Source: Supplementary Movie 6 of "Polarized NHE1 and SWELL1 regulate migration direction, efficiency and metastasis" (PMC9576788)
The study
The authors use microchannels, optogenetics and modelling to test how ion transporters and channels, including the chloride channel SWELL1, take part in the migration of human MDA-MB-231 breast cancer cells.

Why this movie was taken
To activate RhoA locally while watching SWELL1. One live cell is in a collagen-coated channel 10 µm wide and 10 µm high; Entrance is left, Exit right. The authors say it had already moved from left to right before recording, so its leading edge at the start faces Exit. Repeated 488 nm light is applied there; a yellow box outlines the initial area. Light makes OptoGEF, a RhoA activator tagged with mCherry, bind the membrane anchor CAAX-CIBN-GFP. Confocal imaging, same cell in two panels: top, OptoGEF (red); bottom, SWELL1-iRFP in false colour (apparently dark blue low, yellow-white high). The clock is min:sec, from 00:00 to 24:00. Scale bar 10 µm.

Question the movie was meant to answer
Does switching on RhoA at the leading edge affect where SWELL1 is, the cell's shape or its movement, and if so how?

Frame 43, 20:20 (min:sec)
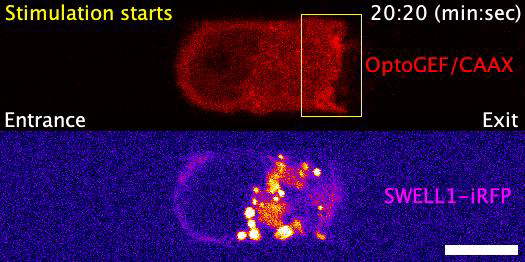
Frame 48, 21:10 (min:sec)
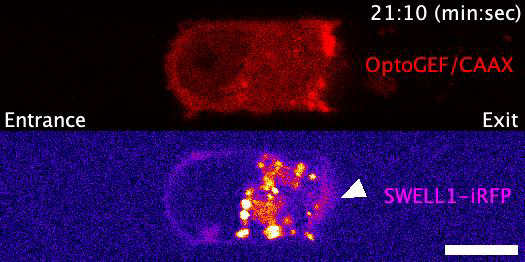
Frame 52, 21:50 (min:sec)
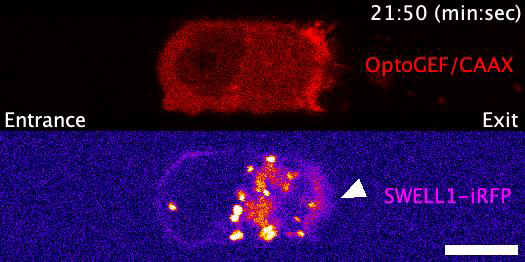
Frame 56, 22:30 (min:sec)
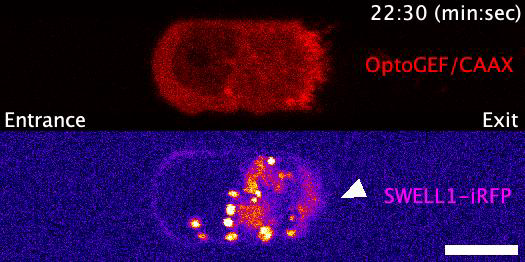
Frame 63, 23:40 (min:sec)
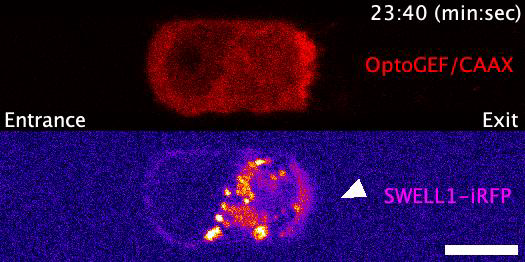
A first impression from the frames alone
The cell reverses before SWELL1 becomes clearly enriched at the new rear. Seen: recruited OptoGEF is patchy by 20:20. The fastest movement toward Entrance falls between about 20:40 and 21:30, when SWELL1 at the stimulated edge is still the same broad haze present at 20:00. The sharp, brighter SWELL1 arc there is clearest at 23:40, after movement has slowed. Only the dimming at the opposite pole overlaps with the onset of motion. Inference: contraction may start the reversal, with SWELL1 enrichment following and perhaps stabilising the new polarity. Alternatively, channel activity could rise without the protein moving, which this movie cannot report.

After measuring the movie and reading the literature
Cell reverses before channel visibly builds up
In the single cancer cell filmed, switching on RhoA at the front made the cell back up within about 30 seconds, while a further rise of the chloride channel SWELL1 at that end appeared only one to three minutes later and SWELL1 at the far end faded as the cell turned.

The limits come first. This is one cell and one reversal, without a membrane marker, a myosin readout or a channel blocker. The paper's own 23-cell curve leans against a general version of the claim: mean SWELL1 at the old front is already about 1.5-fold at its first point after light and about 1.9-fold at one minute (Fig. 4c, by eye).

The movie asks whether RhoA, switched on at a leading edge, moves SWELL1 and turns the cell. Before light the cell drifts toward Exit at 0.4 µm/min. OptoGEF is patchy at the lit edge by 20:20. Organelles and Entrance edge turn at about 20:24, and the Exit edge at about 20:41 with a wide interval. The body moves fastest between 20:30 and 21:30. Through 21:20, SWELL1 at the lit edge is no higher than in the last minute before light. It then rises about 1.2-fold raw, or 1.5-fold against the falling whole-cell signal, at 21:30, 21:50 or 23:10 depending on the measure. So the order is seen, but the lag is loose, and the edge is still retracting quickly at 22:00-23:00.

Several measurements cut the other way. SWELL1 at that edge was already climbing before light, and stands above its six-minute average, relative to the cell, during the turn. OptoGEF brightens in the same rim, so part of the late arc may be a change of edge shape. SWELL1 at the opposite end roughly halves by 20:50, so the ratio between poles changes with motion. I cannot tell whether that fading leads: the intervals overlap. Conversely, the Exit edge exceeded the Entrance edge in 13 of 13 frames while the cell still moved toward Exit, so the ratio alone did not set direction in this wide channel.

In Movie 7, one SWELL1-knockdown cell pulls in its lit front and then advances again. In Movie 5, where SWELL1 itself is recruited, enrichment precedes the turn, so the method can see the opposite order. I favour RhoA-driven contraction as starter with SWELL1 needed for lasting reversal, but contraction is inferred from published traction data for this tool.

The paper already reports retraction without reversal after knockdown and gradual SWELL1 accumulation, but says accumulation causes reversal and does not align it with movement. Contraction-first repolarisation is known from optoPlexin. What is left as new is a one-cell timing detail that qualifies the causal wording.

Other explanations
1. Changed pole ratio drives reversal (authors' view for recruited SWELL1, Fig. 2). For: ratio goes 2.3 to 3.7 between 20:10 and 20:50 as the Entrance edge fades. Against: Exit exceeded Entrance in 13 of 13 frames over six minutes of movement toward Exit, where Fig. 2a predicts reversal; but Fig. 2 is for confining channels, this one is 10 x 10 µm, and the Exit haze may include cytoplasm. 25%.
2. Channel activity rises without the protein moving. For: the paper cites RhoA modulation of volume-sensitive chloride channels; knockdown blocks most reversals. Against: retraction starts in the knockdown cell. Cannot be measured here. 15% as the trigger; could sustain reversal under any reading.
3. The late arc is partly geometry: a ruffled edge becomes a smooth edge-on dome. For: OptoGEF brightens in the same band just before; the step time depends on the measure. Against: pole-zone SWELL1/cell mean also rises 37 to 49. 50% as a contributor, not exclusive of the others.
4. Bleaching, focus, scaling or splicing. For: whole-cell SWELL1 falls 22% after light and frame rate triples. Against: background steady at 22-23, no duplicates, Entrance edge falls far more than the cell. Under 10% as the whole explanation.

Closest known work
Nearest overall: PMC9576788 (source, opened). Same: RhoA activation, SWELL1 rise at the old front, retraction without reversal in knockdown. Left as new: the within-cell order of turn, far-pole fading and later Exit-edge rise, in one cell.
Nearest outside: PMC5482063 (opened, passages): optoPlexin at a leading edge gives RhoA-dependent retraction after about 2.5 min and distal protrusion about 75 s later, with cells steered away. Same contraction-first repolarisation; differs in receptor, cell type and absence of an ion channel.
PMC5309899 (opened, passages): origin of optoGEF-RhoA; traction rises within about 1 min; no SWELL1.
PMC12113259 (opened, passages): RhoA GEF recruitment retracts or protrudes depending on GEF level; no SWELL1 in the passages read.
PMC12404997 (opened by keyword): RhoA/myosin II confined migration; only hit is a citation of the source.
PMC8595366 (abstract only): multi-step repolarisation in microchannels.
None found that orders SWELL1 redistribution against retraction; search covers open titles and abstracts only.

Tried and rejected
Withdrawn after a change-point test: my earlier claim that Entrance-edge fading starts 10-20 s before the turn; confidence intervals overlap. Narrowed: 'not above pre-light' depends on using the last pre-light minute as baseline. A fixed-row pole measure was contaminated by vesicles (values to 175) and replaced by vesicle-masked profiles. Aligning to the red edge mixed in filopodia and deepened the dip at 20:30-20:40; SWELL1's own edge was used. The sharp 23:10 step moved to 21:30-21:50 with two other measures. First Movie 7 positions used a wrong scale bar (corrected). Nuclear tracking in Movie 7 was unstable, and its lit edge is partly hidden by the box. OptoGEF cannot be the membrane marker because light recruits it.

